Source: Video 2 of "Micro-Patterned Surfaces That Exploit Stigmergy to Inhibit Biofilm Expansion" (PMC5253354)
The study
The authors grow bacterial biofilms in the narrow space between nutrient medium solidified with gellan gum and a thin slab of PDMS (silicone). One half of the slab carries parallel micro-fabricated furrows lying across the path of expansion; the other half is smooth. They ask how surface pattern affects active biofilm expansion.

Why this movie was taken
It compares the two surfaces for Proteus vulgaris (strain ATCC 13315), which spreads by flagella-driven swarming. Phase contrast, no fluorescent marker. Left panel: leading edge on the furrow side; phase-bright bands are the furrows, 5 µm wide, 1 µm deep, 10 µm apart. Right panel: leading edge on the corresponding smooth side. Outward from the inoculation point is leftwards in the left panel and rightwards in the right panel. The clock at top right (min:s) runs from 00:00 to 33:16. The caption gives one frame every 2 s, but 500 frames over this clock means about 4 s per frame. Scale bar 20 µm.

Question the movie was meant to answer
How do the leading edge and the cells in it move on the furrowed surface and on the smooth surface?

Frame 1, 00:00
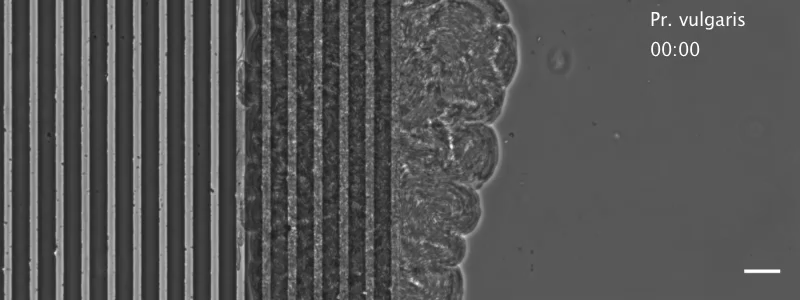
Proteus vulgaris is spreading here as a swarm, a crowded sheet of rod-shaped cells squeezed between nutrient gellan and silicone. In the related Proteus mirabilis, cells placed on a solid surface become long, more heavily flagellated swarmers (PMC9478170), and swarmers generally align into rafts that move as a group through a thin fluid film. Flagellar thrust, perhaps helped by growth behind, pushes the front outward, and the cells probably also have to pry the silicone off the gel. The experiment asks whether furrows lying across that path redirect or hold back this collective push.

On the smooth side, the swarm already advances as rounded lobes tens of micrometres wide, separated by clefts. Curved, swirling bands of aligned cells fill the lobes right up to the rim, which suggests each lobe is a locally coordinated group.

On the furrowed side, the swarm has two edges. The dense sheet ends in scalloped bulges partway across a ridge, leaving unfilled pockets on it. Ahead of that, cells have already entered the next furrow, lying along it as slender rods or small rafts, sparse in places and absent in others. Cells therefore seem to run along an open furrow before the ridge behind it is full. Furrows farther out look empty.

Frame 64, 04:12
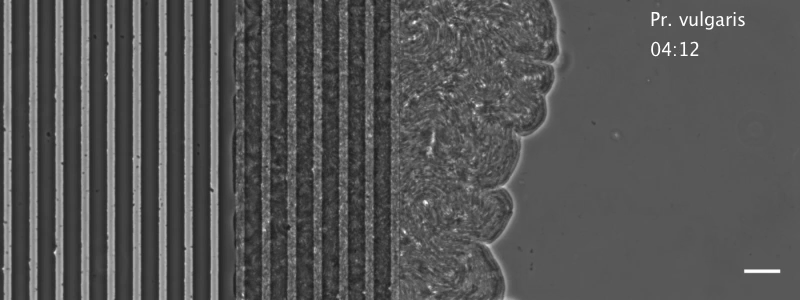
The furrowed swarm consolidates ground its scouts had already reached, while the smooth one keeps advancing. On the smooth side, the front moves out by roughly 19 µm in about four minutes, 4 to 5 µm/min. On the furrowed side, cells crowd the leading furrow along its whole visible length by about 03:15, and the last unfilled pockets on the ridge behind it close by about 04:00. From about 01:30, first beside an already crowded stretch, shallow bulges appear over the furrow's outer wall. By 04:12 they line most of the wall but reach only 1 to 2 µm onto the next ridge. Cells probably enter the open furrow easily and are guided along it, while crossing the ridge means prying silicone off the gel again.

The smooth rim advances by local breakouts. By 01:52 a small new lobe has pushed out at a cleft; a sparser pocket within it then fills with cells, and another small lobe appears beside it. Cells curve parallel to the rim and the swirls behind keep rearranging, so lobes are temporary cooperating groups, not fixed rafts.

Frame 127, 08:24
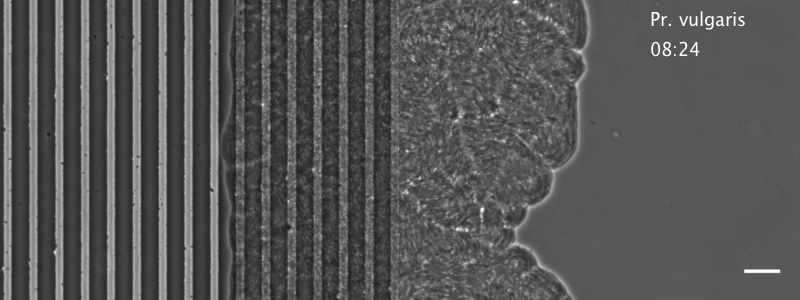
The swarm on the furrowed side is creeping out over the next ridge, so the furrow slows it without stopping it. Most of the edge gains only 1 to 2 µm here, while one bulge breaks away from the rest. It moves slowly until about 06:40, then faster, near 2 µm/min. By 08:24 it stands roughly 8 µm beyond the furrow wall, at the threshold of the next furrow, while typical stretches have crossed only about 3 µm of the 10 µm ridge. Probably cells accumulate behind the furrow wall until one group wedges the silicone up locally, after which its own advance gets easier. Packing by growth could contribute, but the movie cannot separate it from flagellar thrust.

The smooth-side swarm still outpaces it, gaining about 10–30 µm depending on place. At 04:56 a small bud projects from a cleft and is absorbed into the broader front by 05:36. The lobe beside it rounds up, its cells curving concentrically along the rim, then joins a broader front by 08:24. A deeper cleft persists lower down as the lobe beyond it surges forward. Neighbouring groups thus advance unevenly, then merge.

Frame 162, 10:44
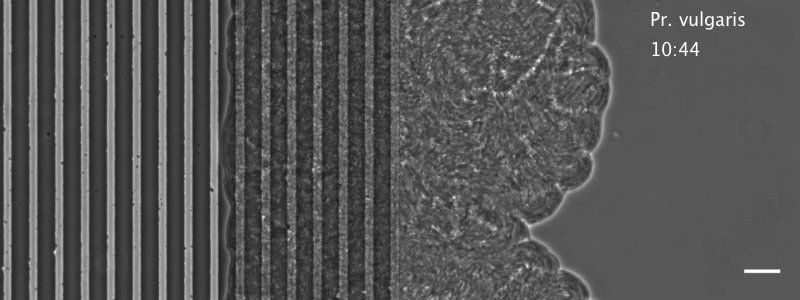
On the smooth side, the swarm keeps advancing as groups of aligned cells regroup at the rim. Most of the front gains about 14 µm, roughly 6 µm/min, while the deep cleft lower down lags. At 09:12 a small lobe beside a cleft bulges out and hooks over its neighbour. By 09:36 its cells curve concentrically, and by 10:44 this stretch leads and has largely merged with the lobe below. Nearby, another small lobe becomes distinct between 09:56 and 10:20, so lobes arise as well as fuse. Bright seams between differently oriented swirls rearrange from one view to the next, probably where colliding rafts leave gaps or tilted cells.

On the furrowed side, the leading bulge comes up against the next furrow by about 08:40 and goes no farther. It widens along the furrow's edge instead, so about a quarter of the visible front now lies there. The rest keeps creeping and has typically crossed only half the ridge. The furrow still looks empty, so arriving at its edge is not enough for cells to drop in. Probably lateral filling is easier once the silicone has been lifted nearby, but these frames cannot show the lifting directly.

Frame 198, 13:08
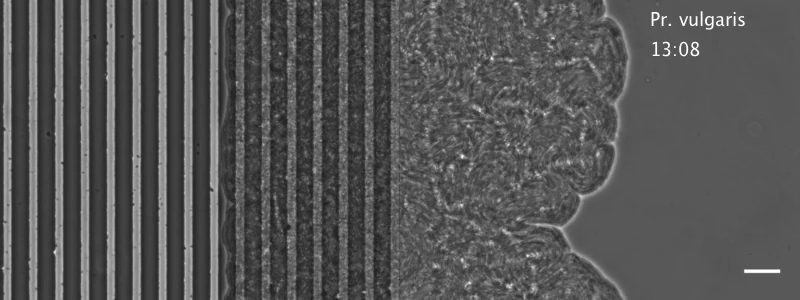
On the smooth side, the trailing parts of the swarm are now catching up. The deep cleft and the lobe below it move out by roughly 15–18 µm, while the leading rim gains only about 10 µm. As the cleft closes, the two flanking lobes press together but do not fuse at once: from about 11:56 a thin bright seam runs inward from the cleft, with cells curving along either side. Each lobe probably keeps its own alignment, perhaps with a sliver of unfilled space between them. A small lobe becomes distinct just below this cleft by 12:20, while interior swirls keep reorganizing.

On the furrowed side, the bulges broaden and join sideways. About half of the front now lies within 3 to 4 µm of the next furrow, the leading stretch right against it, while notches and the outermost stretches lag. That furrow still looks empty more than four minutes after the first cells came up to it. Cells on the ridges just behind still change place between frames 4 s apart, so the slow front probably reflects difficulty opening new space rather than loss of motility at the edge.

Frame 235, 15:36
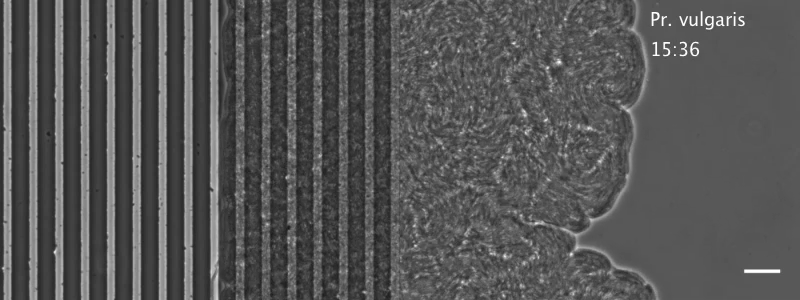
The furrowed swarm makes its first entry into the next furrow by crossing locally from the ridge behind. At 15:08 the furrow is empty; at 15:12 a slender outline, probably one long cell or a thin raft, slants into it from the ridge edge, and 4 s later it spans the furrow. More outlines join it and turn to lie lengthwise along the outer wall, running toward the nearer end of the view. The breach is not where the front first came up to the furrow, which had been pressed there for over six minutes, but at a stretch that arrived only about a minute earlier. Waiting time alone therefore does not set where cells break through; probably some local weakness or a well-aligned raft does.

On the smooth side, the swarm gains about 8–11 µm along most of the rim and up to 17 µm on lagging flanks. At 13:56 a small bud stands out between two lobes; its cells then run along the outside of the rim and wrap the neighbour below by 14:36, forming one broad front. A long seam runs inward from the rim at 14:48 and is gone by 15:12, so boundaries between differently aligned groups can dissolve within half a minute. The deep cleft advances but persists.

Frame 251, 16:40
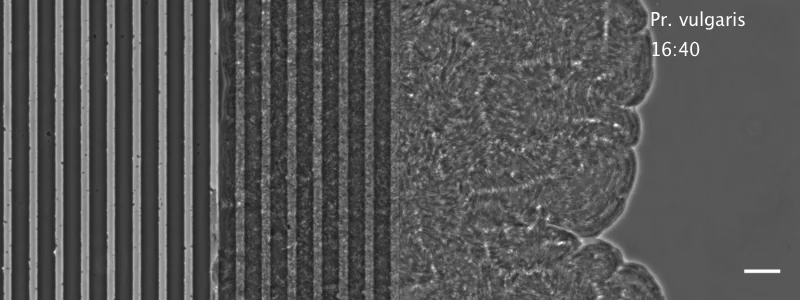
The furrowed swarm now has a foothold in the next furrow and is spreading along it. Between 15:48 and 15:56 a larger group pushes in from the ridge beside the first slender entrants and fills the furrow's width as a rounded outline, with a seam running back from it across the ridges. By 16:40, cells or rafts occupy roughly the nearest third of the visible furrow. Their leading end moves about 30 µm lengthwise in the last half minute, near 60 µm/min, while the ridge beyond stays empty. Once breached, a furrow is thus an easier path along than across, as in the previous one.

On the smooth side, the swarm gains about 4–5 µm along most of the rim. The small hooked lobe at the cleft's edge merges into its larger neighbour by 16:20. That lobe then rounds up, its cells curving concentrically, while a small lobe separates above it along a seam by 16:28. Below, it presses against the neighbouring lobe, pinching the cleft toward a narrow gap.

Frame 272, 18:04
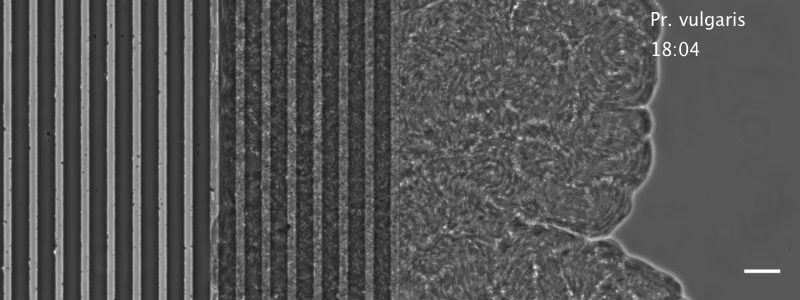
The furrowed swarm has colonised the newly breached furrow along its whole visible length while still failing to cross onto the ridge beyond. From 16:40 the leading end runs on as one unbroken advance at about 90 µm/min and leaves the far end of the view by about 17:50. It passes stretches where the swarm on the ridge behind had not yet reached the furrow, so this filling is travel along the furrow from the breach rather than many separate entries. Behind this thin, elongated vanguard, the stretch nearest the entry fills more densely, and the boundary of that dense packing moves only about a tenth as fast. Cells probably follow the furrow because it is already open space, with flagellar thrust redirected lengthwise.

The smooth-side swarm gains roughly 3–8 µm along the rim. The small lobe between two clefts rounds up around 17:08, its cells curving concentrically, then narrows by 17:52 as its lower neighbour bulges alongside. The seam behind the deep cleft persists throughout, unlike the fleeting interior seams, suggesting a lasting separation between the flanking groups.

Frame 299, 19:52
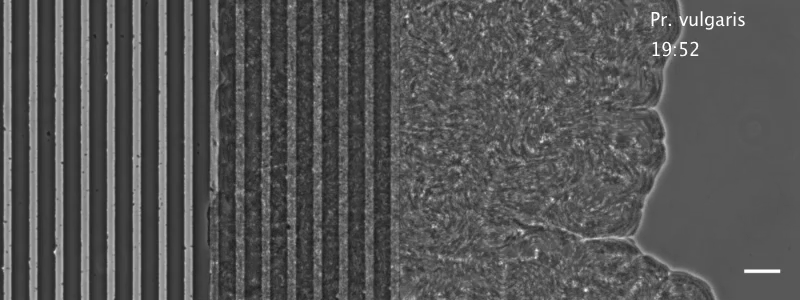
The furrowed swarm has begun to cross onto the ridge beyond the newly entered furrow, about a minute and a half after cells first spanned its visible length. Dense packing spreads from the earlier entry region until it fills roughly a third of the furrow, replacing the sparse vanguard. By 19:24 a shallow bulge, about 20 µm long, has emerged over the outer wall beside that densely packed stretch, and by 19:52 it is nearer 25–30 µm long but only about 1 µm deep. No bulge forms where the furrow is still sparse. This sequence of filling, then crossing, fits the idea that cells must crowd locally before they can wedge up the silicone, though it does not show the force involved.

On the smooth side, the rim gains about 4–10 µm. Two small lobes above the deep cleft merge by 18:40 into one rounded lobe with concentrically curving cells, and its boundary with the lobe below flattens by 19:52. The deep cleft's flanks close together as they advance, but their seam lengthens outward rather than dissolving, its older part staying where the cleft first closed.

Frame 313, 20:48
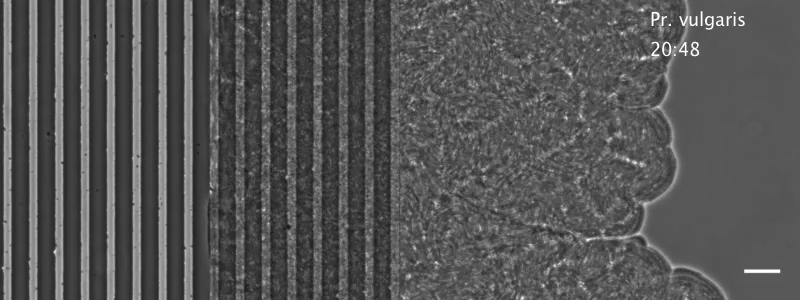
On the smooth side, the swarm breaks a broad stretch of front back into separate lobes, so alignment within local groups is again shaping the rim. Between the two clefts, cells begin curving concentrically by about 20:12, and by 20:28 they form a rounded lobe whose crown gains roughly 6 µm over the minute and whose lower shoulder gains about 10 µm. The cleft above it barely moves. Smaller lobes become distinct above that cleft by 20:20 and beside the deep cleft by 20:28–20:40. Probably cells circulating along a lobe's rim direct thrust outward at its crown, leaving the junctions between groups behind. Short beaded seams behind the lobe shift within seconds, whereas the deep cleft's seam persists.

On the furrowed side, the newly entered furrow is being packed from the swarm behind as well as along its length. Well away from the first breach, dense groups push in from the ridge at separate places, one beside a notch by about 20:20–20:28, and the densely packed share of the furrow rises from about a third to more than half. The bulge onto the next ridge lengthens to about 35 µm but hardly deepens, so sideways widening remains easier than outward advance.

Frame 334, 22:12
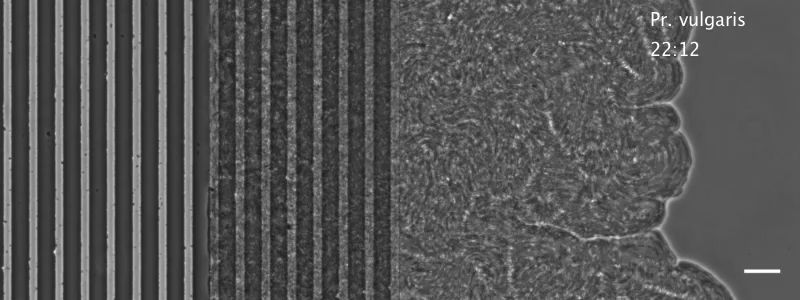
The smooth-side swarm keeps advancing while its lobes compete for space along the rim. Between the two clefts, cells in the larger lobe curve concentrically throughout, and its crown gains about 9 µm, near 6 µm/min. It also widens sideways as the small lobe above it narrows and falls behind. By 22:00 the lobe above the upper cleft has rounded up too, its cells curving in strong arcs. Groups with a persistent circulating alignment probably keep thrust on the rim and squeeze weaker neighbours.

Just above the deep cleft, the lagging shoulder gains roughly 12 µm. Below it, small lobes merge into a smoother flank by about 21:28. The cleft's seam extends outward and also becomes more distinct inward, so the flanking groups still do not mix, whereas beaded seams elsewhere vanish within seconds.

On the furrowed side, the bulge onto the next ridge nearly doubles in length, from about 35 to 65 µm, and runs to the end of the view, yet stays only about 1 µm deep. Meanwhile cells pack the breached furrow until dense texture covers about four fifths of it. The swarm is lining up along the outer wall before it advances outward.

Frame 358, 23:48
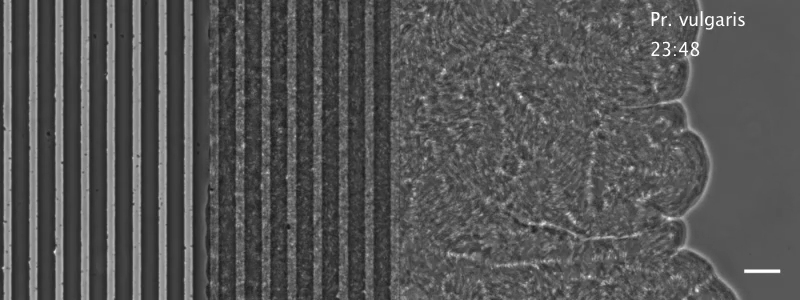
On the smooth side, the long-lived seam beside the deep cleft gives way at its outer end, although its inner part persists. Below the seam, cells curl into a tight swirl by about 22:44 and bulge out as a small rounded lobe by 23:16. By about 23:36 the seam's outermost part has gone and cells fill its place. Probably the turning group pushed across the weakest, newest stretch of boundary.

The larger lobe above regroups repeatedly. A small crown of concentric cells at 22:28 merges with the lower shoulder into a broad front by 22:44. Beaded seams run toward the rim at 23:00, but by 23:32 a circulating lobe has re-formed. Its crown gains about 10 µm overall, still near 6 µm/min, so outward motion continues while alignment is rebuilt within seconds.

On the furrowed side, the swarm crosses at a second site. Dense packing now covers about nine tenths of the furrow, and from about 22:56 a new bulge forms far along it, more than 70 µm from the first, reaching about 23 µm long by 23:48. One or two fainter ones may be starting between them. The first bulge barely deepens. That new crossings follow as each stretch fills again supports local crowding as the step before crossing.

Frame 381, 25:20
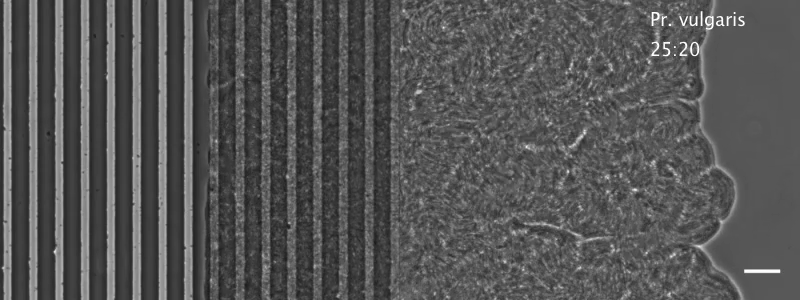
On the smooth side, the swarm repartitions its leading lobe while pushing out faster, about 14 µm at the crown or 9 µm/min, against roughly 6 µm/min before. From 24:20 to 24:32, beaded seams run nearly parallel to the rim, separating concentrically curving cells at the edge from groups behind. By 24:48 the lobe leans toward the deep cleft. At 25:04 a bright oblique seam reaches almost to the rim, and by 25:20 a notch nearby sets off a new, narrower leading lobe. Probably differently aligned streams met there, and one took over the outward push.

The group just above the deep cleft gains most, about 18 µm. The old seam shortens to its inner part and cells fill its former outer course, so only this outer stretch of the boundary is failing.

On the furrowed side, the swarm now crosses at several places at once. By 25:20 about five separate bulges, from under 10 to about 70 µm long, line most of the furrow's outer wall, though typically only 1 to 2 µm deep. A thin seam crosses the ridges behind and ends beside one of the new bulges, as one did at the earlier furrow entry, so regrouping cells may feed these breaches.

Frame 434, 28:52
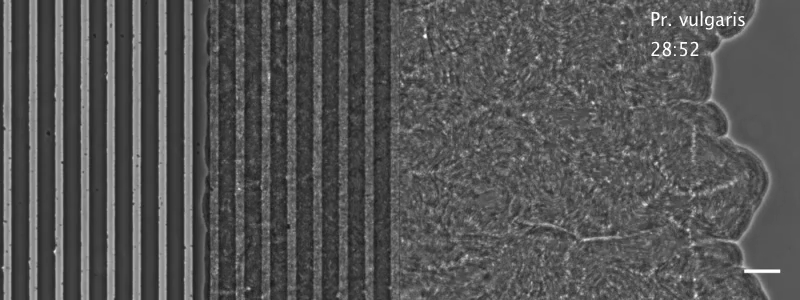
The leading lobe on the smooth side takes over its neighbours and broadens, about doubling its span along the front to roughly 60 µm. Its crown advances about 17 µm, fastest before 25:56, then mostly near 4 µm/min. It absorbs the lower shoulder by 25:56 and the upper one by 27:04, as cells curve concentrically around the combined rim. Perhaps the same thrust now has a longer edge to open. By 28:52, branching beaded seams divide the lobe while rim cells remain aligned along the edge, suggesting competing streams behind.

Beside the deep cleft the inner seam persists, while a newer outer seam separates the leading lobe from a small lobe that emerges below by 25:56. Cells fill the gap between these seams.

On the furrowed side, the separate bulges widen and join until the whole visible front has left the furrow wall, but a typical stretch stands only about 2 µm onto the ridge and the farthest about 4 µm. Farther back, roughly 60 µm or more behind this front, the texture of packed cells now persists from frame to frame, whereas near the edge it still changes within 4 s. Those rear cells have probably slowed or jammed, which could reduce the supply reaching the slow edge.

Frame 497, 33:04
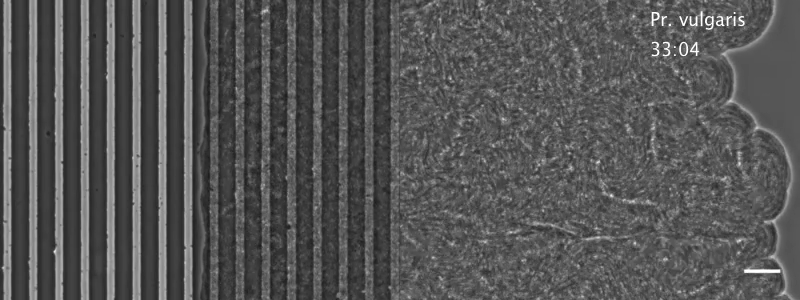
The leading group on the smooth side keeps its hold on the rim but slows, its crown gaining about 12–14 µm: nearly 5 µm/min until 30:16, then under 3 µm/min. A lower shoulder splits off at 29:36 and is reabsorbed by 30:16, after which cells curve concentrically through the whole lobe. At 32:24 a straight beaded seam briefly cuts the rim group from cells behind; by 33:04 only a stub remains. Perhaps weaker delivery of cells from behind contributes to the slowing.

Lagging neighbours meanwhile catch up. The small lobe below gains up to 20 µm, and a flat stretch above rounds into a concentrically aligned lobe from 30:16. The old inner seam persists, and by 33:04 a fainter line links it almost to the rim, so this boundary repeatedly loses and rebuilds its outer part.

On the furrowed side, the front creeps on at about 0.4 µm/min and has typically crossed less than half of the ridge. One bulge gains nearly 3 µm, much of it in a spurt around 32:40, and stands about 4 µm short of the next furrow, which still looks empty. Cells 50–60 µm behind have become largely still, while those nearer the edge keep moving, so the mobile zone behind this front has narrowed.

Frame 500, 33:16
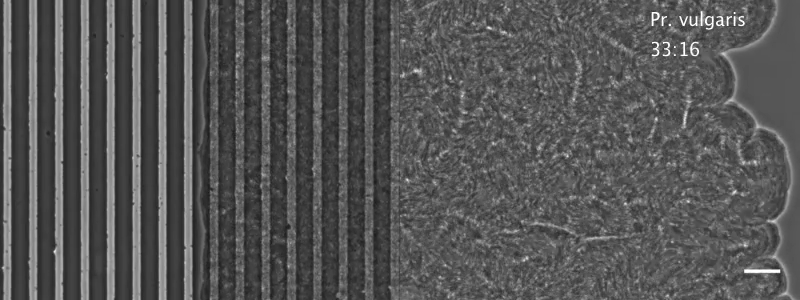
The swarm on the smooth side reshuffles its cell groups within seconds while its rim barely moves, as expected over 12 s at the recent pace. Behind the leading lobe, a curved beaded seam breaks up by 33:08 and is essentially gone by 33:12, when a short straight seam appears behind the junction of two upper lobes and sharpens by 33:16. At the leading lobe's upper shoulder, a seam now curls inward from the notch, with cells bending around it, perhaps an early split that the movie ends too soon to test. Probably these seams mark brief collisions between differently aligned, fast-moving rafts.

The old inner seam beside the deep cleft persists, but the faint line linking it to the rim fades again, so that outer boundary is still unstable.

The furrowed front does not visibly change. It stays partway across the ridge, some 4 to 7 µm short of an apparently empty furrow. Over the movie, the furrowed swarm ran lengthwise quickly wherever a furrow opened but crossed ridges slowly, whereas the smooth swarm kept advancing through lobes that formed, competed and merged.

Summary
Proteus vulgaris spreads as a swarm of aligned rods between gel and silicone. Probably flagellar thrust, perhaps with growth, wedges the two apart. On the smooth side, the swarm advanced throughout as lobes of curved, aligned cells that budded, competed and merged, gaining about 160 µm in 33 min (about 5 µm/min), with some slowing of the leading lobe near the end. Seams between differently aligned groups mostly came and went within seconds to minutes.

On the furrowed side, the front gained only about 19 µm beyond the outer wall of the furrow it held at the start (about 25 µm from its first dense edge). Cells crowded that furrow (to about 03:15) and crept over the next ridge (about 01:30 to 15:00). A few slender cells or rafts slipped into the following furrow at 15:12, a larger group followed by 15:56, and their descendants or followers spanned its visible length by about 17:50. Dense packing took several minutes more. Bulges then crossed the outer wall beside crowded stretches, first by 19:24, at about five places by 25:20, and everywhere in view by 28:52. At 33:16 they were still 4 to 7 µm short of another furrow. The swarm therefore moved in steps: local breach, fast lengthwise spread, crowding, slow crossing.

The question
On the smooth surface, the edge advances continuously as shifting lobes, with cells behind it swirling and realigning. On the furrowed surface, the edge stays nearly straight and moves intermittently, about six to eight times more slowly, while cells that enter a furrow spread along it. The movie answers clearly for the leading edges: compare 00:00, 13:08, 19:52 and 33:16. It answers only partly for the cells: 15:12–17:50 shows local entry and lengthwise spread, but individual speeds and reversals are mostly not resolved. It does not show why crossing is slow, because silicone lifting, fluid and force are invisible. It covers one region of each surface, and the size of the difference may not be general: in another movie of the same study, a furrowed front of this species crossed each 15 µm furrow period in about 3.3 min, close to the smooth rate here.

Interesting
1. The long-lived seam beside the deep cleft formed where the cleft's sides met, from about 11:56, and its older part kept its position and its bend to 33:16 while the front moved on. It may be anchored, perhaps as a gel crease, silicone fold or trapped fluid, rather than a boundary carried by cells. The fixed position is fairly certain, the cause a guess. Image that spot before and after swarming, and track two-colour cells around it.

2. Cells spread lengthwise in a furrow at roughly 90 µm/min (16:40–17:50), far faster than even the smooth front, in one unbroken advance that passed stretches the ridge swarm had not yet reached. Opening new space, not motility at the edge, may therefore limit advance. Fairly sure of the speed, less of the cause. Vary silicone stiffness or adhesion, and measure its lifting by interference microscopy.

3. Behind the furrowed front, cells progressively stop rearranging. Texture about 60 µm back, which at first changed within seconds, is largely unchanged over 20 s by the end, while cells within about 35 µm of the edge, and smooth-side cells far behind their front, stay mobile. The stalled front may let cells behind it jam or change state, or their loss of motion may starve the front. The slowing is fairly certain, though compression can exaggerate stillness; the cause is open. Track sparse labelled cells with depth behind the front.

4. Leading lobes often contain concentrically aligned cells and overtake their neighbours. Circulation may sustain thrust on the rim, or simply follow from confinement: other swarming bacteria form a single swirl in round wells 40–90 µm across (PMC8112864). Low confidence. Test whether circulation precedes outgrowth.

